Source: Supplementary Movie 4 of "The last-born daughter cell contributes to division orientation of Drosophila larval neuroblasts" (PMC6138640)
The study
The authors film neuroblasts (neural stem cells) in cultured whole brains of early third-instar Drosophila larvae. Each neuroblast division produces a smaller daughter, the ganglion mother cell (GMC). They use laser ablation and genetics to ask what sets the division axis from one cell cycle to the next.

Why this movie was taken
It is a control for GMC ablation. A two-photon laser (800 nm) targets another cell touching the neuroblast, away from the last-born GMC, to account for laser damage and debris. Worniu-GAL4 drives PH::GFP, a membrane marker (single channel, shown in grey). Authors' overlays: a red lightning symbol marks the ablation, arrows mark division axes. Confocal stacks were taken every 210 s (16 sections, 1.2 µm apart); some movie frames are repeats. The printed clock (hh:mm:ss) runs from -00:24:25 to 01:39:47; what time zero marks is not stated, probably the ablation. Scale bar 5 µm.

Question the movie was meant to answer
What happens to the neuroblast's shape and to the orientation of its divisions, before and after a neighbouring cell other than the last-born GMC is targeted?

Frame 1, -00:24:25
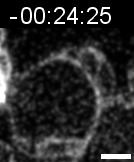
The large cell here is a neuroblast, a neural stem cell that divides again and again, each time keeping most of its volume and budding off a small ganglion mother cell (GMC). In other work, apical Par-complex proteins and Pins/Mud align the spindle, while fate determinants go to the basal side inherited by the GMC. Successive neuroblast divisions tend to keep nearly the same axis, so GMCs pile up on one side. Something must carry that orientation through interphase, when much of the cortical polarity is lost; contact with the last-born GMC is one candidate. This control damages a different neighbour, to test whether laser injury alone disturbs the axis.

The neuroblast is now undivided, about 14 µm across, with no cleavage furrow or elongation. PH::GFP, which binds membrane phosphoinositides, outlines it and smaller cells pressed against it: a pair on one shoulder and a flattened one beneath, where the neuroblast's own border is flattened too. These are probably its progeny, having inherited marker made under Worniu-GAL4, but the frame cannot show which was born last. That flattened side suggests interphase rather than full mitotic rounding, though a membrane marker shows neither chromosomes nor spindle. No ablation or division axis is marked yet.

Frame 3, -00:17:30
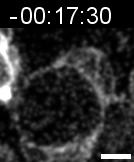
The neuroblast is still undivided, but it may be starting to round up for mitosis. Its flattened underside tilts first, then bows outward by -00:17:30, and the cell beneath, a slab before, now looks like a thin, curved layer pressed against it. The width stays near 14 to 15 µm, so the cell seems to be changing shape rather than growing. In other dividing cells, including fly neuroblasts, a stiffening actomyosin cortex and rising internal pressure round the cell at mitotic entry, giving the spindle room. That is probably the cause here, but it is not proven: the upper border away from the shoulder pair has straightened, and the pair's outlines have blurred, so a small tilt or focus shift could account for part of the change.

The shoulder pair remains attached, so the neuroblast keeps these contacts. With no furrow or elongation, the coming division axis cannot yet be read, and no ablation is marked.

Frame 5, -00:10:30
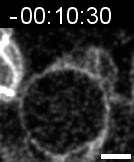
The neuroblast has become nearly spherical, which strengthens the case that it is rounding for mitosis. It is already round at -00:14:00: its underside bows outward and its upper border away from the shoulder pair has curved out too, leaving a cell about 14.5 µm across in both directions. It keeps that shape at -00:10:30. Opposite sides fill out with little widening, the round outline then holds, and the unrelated, strongly labelled cell group keeps its partitions, so a focus shift alone is now a less likely explanation. Probably cortical actomyosin tension and internal pressure are pushing out the dents made by neighbours; PH::GFP shows neither directly.

The shoulder pair stays attached, clearly two cells side by side at -00:14:00, and labelled membrane still lines the lower flank. PH::GFP is brighter at these contacts, probably because adjoining membranes overlap there, so this is not evidence of a polarity crescent. The cell is probably in early mitosis, before anaphase: with no elongation or furrow, its round outline still does not reveal the division axis.

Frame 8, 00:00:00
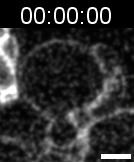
The neuroblast is now dividing asymmetrically, confirming the mitotic rounding inferred earlier. It is still round and unfurrowed at -00:03:30, but by 00:00:00 it has lengthened from about 15 to almost 18 µm, and a furrow pinches its underside, separating a small bud, the future GMC, about 5 µm wide, from a large cell body about 13 to 14 µm across. No membrane clearly closes the neck, so cytokinesis is probably incomplete. The bud's tip stays about where the underside was, while the opposite pole moves away by some 3 µm. In other fly neuroblasts myosin clears from the apical cortex about a minute before the basal cortex (PMC5680339) and the apical side expands in anaphase (PMC10331462), which would give this one-sided growth and, with spindle asymmetry, shift the furrow basally.

This gives the first readable axis: from the large body to the bud, which emerges beside the labelled lower-flank cells. Those may be recent progeny, but their birth order is unknown. The shoulder cells lie on another side, although labelled membrane now runs from them along the flank toward the neck, probably because the body has moved past them. With no ablation marked, time zero more likely marks this division than the laser hit, making this the pre-injury reference.

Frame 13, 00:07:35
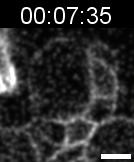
The neuroblast has finished ingressing its cleavage furrow and is leaving mitosis with a new GMC attached. By 00:03:30 continuous PH::GFP-labelled membrane closes the former neck, and the round bud has become a flattened cell, about 5 µm wide, pressed against its mother. Ring constriction and membrane addition probably closed the furrow, and falling cortical tension with adhesion then spread the contact; a membrane marker cannot show whether abscission is complete. The authors' arrow runs from the neuroblast to the bud at time zero, supporting that division as the reference axis.

By 00:07:35 the neuroblast spans only about 10 by 13 µm and flattens against the shoulder pair and the cells below, where the probable GMC now lies beside another labelled cell. Mitotic relaxation could explain the flatter contacts, but much of the narrowing may reflect a changed plane: neighbours shift too, and the 245 s gap breaks the 210 s rhythm, perhaps for ablation setup. No ablation is marked yet, so this shape change cannot be called an injury response.

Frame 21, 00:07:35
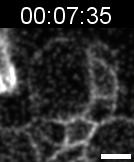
The living cells do not change here: the same 00:07:35 image is held while the authors mark the laser target. The symbol's tip lies among the shoulder cells, just beside the membrane separating two of them and probably inside the longer one. The shoulder was reshaped during the division and the plane has shifted since, so these are probably, but not certainly, the two cells seen there before. The tip is about 7 µm from the centre of the nearer cell below the neuroblast and about 11 µm from the fainter one, which lies where the bud formed and is the likelier new GMC, so the last-born daughter is spared as this control requires. Marking the hit more than seven minutes after the division also supports time zero as the division rather than the ablation.

Focused 800 nm pulses damage cells by multiphoton absorption in a tiny volume, so a neighbour can be injured while the neuroblast survives. Here the PH::GFP outlines of the targeted cells and of the neuroblast look intact, with no visible debris or blebbing, so this image gives no evidence yet that the target has been destroyed. The neuroblast is probably in early interphase, and its contact with the new GMC should remain as a possible cue for the next axis.

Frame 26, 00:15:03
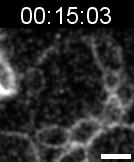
The targeted neighbours are losing their form, the first visible sign that the laser injured them, while the neuroblast survives. By 00:11:15 the shoulder pair's clear outlines have crumpled, with a blurred patch of PH::GFP where the membrane between the two cells had been. The strongly labelled group and the two cells below keep their shapes over the same interval, so a change of plane does not easily explain it. By 00:15:03 that site holds several small, irregular compartments, one only about 2 µm across. Multiphoton damage probably ruptured or collapsed at least the longer cell, leaving folded membrane and perhaps blebs, though other small cells entering the plane could add to this pattern. No marker of cell death is present.

The neuroblast widens from about 10 to 12 µm, mostly on the injured side. It was about 13 µm wide at 00:03:30, with its border there close to where it now lies, so it is regaining a width lost just before the hit. Softer injured neighbours could help, but this is not clear evidence of a new bulge into the damage. Its border there stays continuous, and it has no furrow or new axis. The two labelled cells below, probably including the new GMC, keep closed outlines and stay against it, so the control appears to spare that contact.

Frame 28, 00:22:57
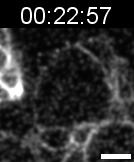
The neuroblast survives and keeps a continuous border beside its injured neighbours, which continue to lose their form. The small compartments at the damaged shoulder break up by 00:18:33 and later flatten into streaks of PH::GFP, probably folded membrane from wounded cells that have lost volume.

The neuroblast's border there, indented at 00:15:03, becomes a smooth outward curve by 00:22:57, and the cell spans about 12.5 by 13.5 µm. Ordinary cortical tension and pressure could push collapsed neighbours aside, but the cell was already about 13 µm wide before the hit, so it has regained its earlier width rather than clearly grown into their space. Nor is this probably a return to mitosis: it remains flattened against the cells below, shows no furrow, and divided only 23 minutes ago. The lower pair, probably including the last GMC, stays in contact, although one outline shrinks between 00:18:33 and 00:22:57. Surrounding cells' profiles change too, and that interval lasts 264 s, so a refocus or shifted plane is likelier than injury spreading to the GMC. No new division axis is visible yet.

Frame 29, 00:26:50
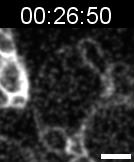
The neuroblast survives in interphase, and its border no longer curves smoothly outward at the injured shoulder. A closed, elongated PH::GFP profile, roughly 5 by 2.5 µm, now lies at that site and dents it. It could be the less damaged member of the targeted pair, a resealed remnant of the hit cell, or another small cell entering the plane.

The neuroblast also tapers toward the cells below, its flank on the damaged side sloping inward. Soft interphase cortex moulded by neighbours could produce this, but an unrelated, strongly labelled cell group changes profile just as much, so tilt or refocus probably contributes. The lower pair stays attached, and one member has a clear, rounded outline about 4 µm wide, making injury spreading to the probable last GMC less likely. No furrow or new axis is visible.

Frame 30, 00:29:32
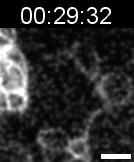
The neuroblast remains in interphase with no furrow or elongation, and most of what differs now probably comes from a new optical plane rather than cell movement. The unrelated, strongly labelled cell group shows a different set of internal partitions, and only 162 s separate the images instead of 210 s, consistent with a refocus or restarted stack.

At the injured shoulder, the elongated PH::GFP profile has lost its closed end and become a broken V, while a rounded outline about 5 µm wide now abuts the neuroblast's flank beside it. That could be a surviving neighbour, possibly one of the targeted pair, but its sudden clarity fits a cell entering the plane better than one rebuilding itself, so the elongated profile cannot be taken as evidence of resealing.

The lower pair, probably including the last GMC, is still in place against the neuroblast. Its members keep recognisable outlines, so the contact this control should spare appears to persist.

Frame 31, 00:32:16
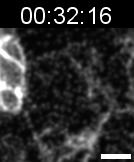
The neuroblast is still in interphase, with no rounding, furrow or elongation 32 minutes after its division. It keeps a broad body that narrows toward the cells below, although its PH::GFP border is faint and broken along the injured side.

The rounded neighbour seen against that flank at 00:29:32 is no longer a clear closed outline, and the broken V has become short, diffuse streaks. Damaged membrane may still be folding or dispersing there, but the unrelated, strongly labelled group again shows different partitions, so much of this is probably a change of plane.

The lower pair now blurs into a patch of labelled membrane joined to the neuroblast's lower flank. It may be progeny cut obliquely. It may also include the plasma membrane extensions that another movie of this study (Movie 8) shows at the interface between neuroblast and last-born GMC, which would mean an active contact. Progeny-sized material thus remains there, but the probable last GMC's outline, and therefore its integrity, cannot be confirmed in this plane.

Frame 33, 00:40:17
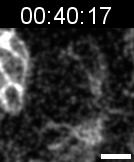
The neuroblast remains in interphase 40 minutes after its division: it is about 11 by 12 µm, with no rounding, furrow or new axis. Its narrow lower end has given way to a broad underside, indented by an arched PH::GFP border about 5 µm across at 00:40:17. A soft interphase cortex could be moulded this way by the cells below, though a different plane probably contributes.

On the injured side, a closed outline about 3 by 5 µm abuts the neuroblast at 00:35:45, then is replaced by diffuse signal. A similar profile appeared and vanished earlier, so a small cell probably persists there and drifts through the plane; whether it was targeted is unknown. The intervals of 209 and 272 s are irregular again, consistent with restarts or refocusing.

Below, the arched border marks one progeny cell, and the brighter patch beside it probably holds another, although that patch has no closed outline. It lies on the neuroblast's lower border, where membrane extensions between neuroblast and last GMC could also brighten it. Either way, the probable last GMC has plausibly kept its contact.

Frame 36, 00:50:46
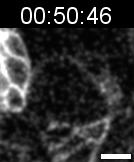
The neuroblast is still in interphase 51 minutes after its division, now about 13 µm wide and 11 µm tall, with neighbours still flattening and denting it. Its cortex is probably still soft, so no rounding or elongation yet predicts the next axis.

The lower progeny look intact. The diffuse PH::GFP patch at 00:40:17 resolves by 00:47:16 into a closed, wedge-shaped cell, which by 00:50:46 is about 5 to 6 µm long and pressed against the neuroblast. The patch was therefore probably membrane cut obliquely, perhaps with membrane extensions from the contact itself, rather than a failing cell. The arched neighbour survives only as a slit with broken borders. Either could be the last GMC, so contact with it probably persists.

At the injured shoulder, an elongated, nearly closed profile is clear at 00:43:46, then its outer border fades to a diffuse patch beside the neuroblast's straight flank. The strongly labelled group keeps its three-cell arrangement and sampling is again every 210 s, so a large refocus is less likely; a collapsing remnant or a cell drifting out of plane both fit.

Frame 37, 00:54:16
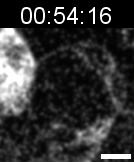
The neuroblast is still undivided 54 minutes after its last division, and its faint upper border now arches smoothly where it had been flatter, giving a profile about 12.5 by 13 µm. This could be the start of mitotic rounding, but a changed plane explains it as well: the strongly labelled group loses its clear partitions and becomes a sheet of bright membrane, as when its surface is grazed, although the interval is still 210 s. The neuroblast also keeps an angular corner beside the lower progeny, so it is not fully rounded, and no elongation or furrow gives an axis.

At the injured shoulder, two PH::GFP borders enclose a thin crescent draped over the neuroblast. A flattened cell probably occupies that site, whether a survivor of the targeted pair or another neighbour; folded remnant membrane is less likely but possible.

The wedge-shaped progeny cell blurs into a patch but stays against the neuroblast, so contact with the probable last GMC plausibly persists.

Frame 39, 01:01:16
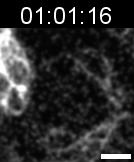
The neuroblast is still in interphase about an hour after its last division, and the arched upper border at 00:54:16 now looks like a change of plane rather than the start of mitotic rounding. By 01:01:16 its flank on the injured side is nearly straight and meets the lower border at a sharp corner, as expected of a soft cortex moulded by neighbours. It spans roughly 13 µm, without elongation or a furrow.

At the injured shoulder, the thin crescent broadens into a profile about 7 by 3.5 µm. A cell with volume therefore probably occupies the site, making folded remnant membrane less likely, but whether it survived the laser or moved in is unknown. The strongly labelled group regains its partitions, so refocusing may contribute.

Below, the arched neighbour reappears as a nearly closed outline about 5 µm wide at 00:57:46, and the wedge-shaped patch resolves into a narrow, membrane-bounded profile by 01:01:16. Both stay against the neuroblast, so contact with the probable last GMC plausibly persists.

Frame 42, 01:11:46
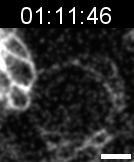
The neuroblast may now be starting to round up for its next mitosis, about 72 minutes after the last division, though it is not yet spherical. Its nearly straight flank on the injured side begins to curve at 01:04:46, still has a straight stretch at 01:08:16, and becomes a smooth arc by 01:11:46. The sharp lower corner softens, and the arched dent in its underside flattens. A cortex stiffening before mitosis would push out such dents. The 54-minute arch was misleading, but this change spans several 210 s steps while the strongly labelled group keeps its partitions, so refocusing alone is less likely.

The neighbour at the injured shoulder thins into a narrow crescent, probably compressed by the neuroblast. Below, the arched cell is a clear lens at 01:04:46, then flattens; its companion stays closed, about 3 to 4 µm long, so contact with the probable last GMC plausibly persists. At about 13 by 11 to 12 µm, without a furrow, the neuroblast still shows no division axis.

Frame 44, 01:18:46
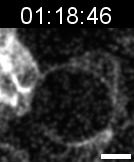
The neuroblast is rounding up, which strengthens the case that it is entering its second filmed mitosis about 79 minutes after the first division. Its dented underside is already pushed outward at 01:15:16, while its flank on the injured side is still straight. By 01:18:46 most of the outline is a smooth circle about 13 µm in both directions, much as it looked some 10 minutes before the previous furrow. A stiffer actomyosin cortex with rising pressure is the probable cause. The strongly labelled group now shows a grazed surface, so the plane has shifted somewhat, but that does not easily explain progressive rounding on several sides.

The rounding cell deforms the lower progeny. The closed companion becomes a blurred wedge against its flank, and the arched cell is no longer distinct, so contact with the probable last GMC plausibly persists. PH::GFP is brighter there, probably from apposed membranes. At the injured shoulder, the crescent becomes a broader, angular cap, so steady compression of that neighbour, suggested earlier, looks doubtful. With no elongation or furrow, the new division axis remains unreadable.

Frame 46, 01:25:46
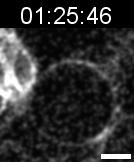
The neuroblast keeps its mitotic shape, still without elongation or a furrow, so it is probably between mitotic entry and anaphase, when the spindle is assembled and aligned. Its outline stays round at 01:22:16 and is about 13.5 µm across in both directions by 01:25:46. The remaining straight stretch beside the injured shoulder has curved out, consistent with a tense cortex holding its shape against neighbours.

The lower progeny are flattened further: the blurred wedge becomes a thin, bright band of PH::GFP following the neuroblast's curve by 01:25:46, with fainter membrane fanning outward. Contact with the probable last GMC therefore plausibly persists as division nears, though individual outlines are lost. The upper border, opposite, sharpens too. In other work, neuroblast membrane gathers apically during mitosis, but a more perpendicular cut through the cortex explains this equally well, since the strongly labelled group again shows different partitions. The angular cap at the injured shoulder fades to diffuse signal, leaving that cell's fate unresolved.

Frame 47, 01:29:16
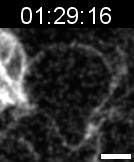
The neuroblast is now in its second filmed asymmetric division. Within one 210 s interval it has lengthened from about 13.5 to 17 µm and become pear-shaped, a broad body about 14 µm wide tapering into a lower bud roughly 4 to 5 µm across. Both flanks curve inward where they meet, but no membrane closes the wide neck, so cytokinesis is still incomplete. Anaphase spindle elongation and an actomyosin ring displaced toward the basal pole probably drive this, though PH::GFP shows neither.

The new axis runs from body to bud, which again emerges from the underside, away from the injured shoulder and beside the bright membrane of the lower progeny. In this plane it therefore looks close to the first axis, about 89 minutes earlier, so injuring that neighbour has not visibly reoriented division. Tilt in depth cannot be judged, and the authors' second arrow is not yet drawn. Progeny membrane now sits in the angle between body and bud, consistent with the last GMC staying in contact.

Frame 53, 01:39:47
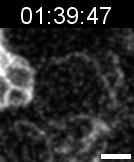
The neuroblast completes furrow ingression and begins returning to interphase shape, having budded off a second GMC. By 01:32:46 continuous PH::GFP-labelled membrane separates a round mother, about 13.5 µm across, from a closed bud about 4 to 5 µm wide; abscission itself cannot be judged. The border is thicker there, because mother and daughter membranes lie together or because, as in other neuroblasts, membrane protrusions form between the new daughters (PMC10331462). The mother's flank on the injured side flattens by 01:36:16, and by 01:39:47 it spans about 12 µm, its underside dented by an arched profile that is probably the new GMC. Falling cortical tension, letting neighbours mould the cell, would explain this, although the plane also shifts.

The authors' arrow at 01:29:16 runs from the large body to the underside bud, supporting the earlier reading: in projection, it differs by only about 4° from the arrow 89 minutes before. In this neuroblast, damaging another neighbour neither stopped division nor visibly reoriented it. That fits orientation information surviving with the spared GMC, but one cell cannot show that the GMC supplies it, and another control in this study (Movie 6) ended strongly misaligned. The targeted neighbour's fate remains unresolved.

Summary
This neuroblast is a stem cell that keeps most of its volume at each division and buds off a small GMC, softening and rounding as it cycles. It starts moulded by neighbours (-00:24:25), becomes nearly spherical by -00:14:00 and divides at 00:00:00, lengthening from about 15 to 18 µm; membrane closes the neck by 00:03:30. Rising cortical tension, then an actomyosin ring shifted toward the basal pole, probably drive this, but PH::GFP shows only membrane. At 00:07:35 the laser target is marked among the shoulder cells, away from the probable new GMC. By 00:11:15–00:15:03 their outlines crumple into irregular compartments while cells elsewhere in the plane keep their shapes, and the neuroblast survives. For about an hour it remains an interphase cell dented by neighbours, with progeny-sized cells against its underside. It begins rounding at about 01:11:46, is nearly spherical by 01:18:46, and buds again from its underside at 01:29:16. Membrane separates the second GMC by 01:32:46, and by 01:39:47 neighbours mould the neuroblast again. Changes of optical plane affect many of the interphase details.

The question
The movie answers this partly, and fairly clearly for orientation in projection. The neuroblast rounds before both divisions, divides asymmetrically before (00:00:00) and after (01:29:16) the targeting, and both buds leave its underside, with the authors' arrows only about 4° apart. Damaging this neighbour therefore did not visibly reorient or block division. The injury did not clearly deform the neuroblast either: its widening toward the damaged shoulder (00:11:15–00:22:57) only regains the roughly 13 µm it had at 00:03:30, and focus changes contribute. Limits remain: this is one cell, with one division on each side of the injury; tilt in depth is unseen; the target's death is unproven; and the last GMC cannot be followed continuously. Single movies also differ: another control in this study (Movie 6) turned its axis by roughly 108° in projection, and one GMC-ablated neuroblast (Movie 5) by about 38°. Showing that the GMC supplies the cue needs many cells in both groups.

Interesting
First, the neuroblast starts rounding roughly 17 minutes before each furrow and is nearly round 10 to 14 minutes before it. Cortical stiffening may start at a fixed point before anaphase, even after nearby injury. Confidence is moderate, from two cycles sampled every 210 s; in Movie 5 another neuroblast, before its GMC was ablated, is still flattened below about 14 minutes before its furrow and round about 10 minutes before, so timing is similar but not identical. Test with myosin and chromosome markers in many cells.

Second, the rounding neuroblast flattens its lower progeny into a band (01:25:46), and the bud then emerges beside them. The tense cell may keep, or even enlarge, its contact with the last GMC just when polarity and the spindle are set: in this study's Movie 2, Baz accumulates apically as rounding starts. The diffuse bright membrane at that contact in interphase (00:32:16–00:43:46) may include the membrane extensions shown at the neuroblast/GMC interface in Movie 8. Confidence is low to moderate, because the cells' outlines blur; test by labelling the GMC separately, measuring contact area in 3D, and weakening adhesion.

Third, cell-like profiles repeatedly appear at the injured shoulder, and labelled membrane still lies there at 01:39:47. One targeted cell may have survived, or another may have moved in; a remnant is also possible. Confidence is low; test with photoconverted targets and a live cell-death reporter.

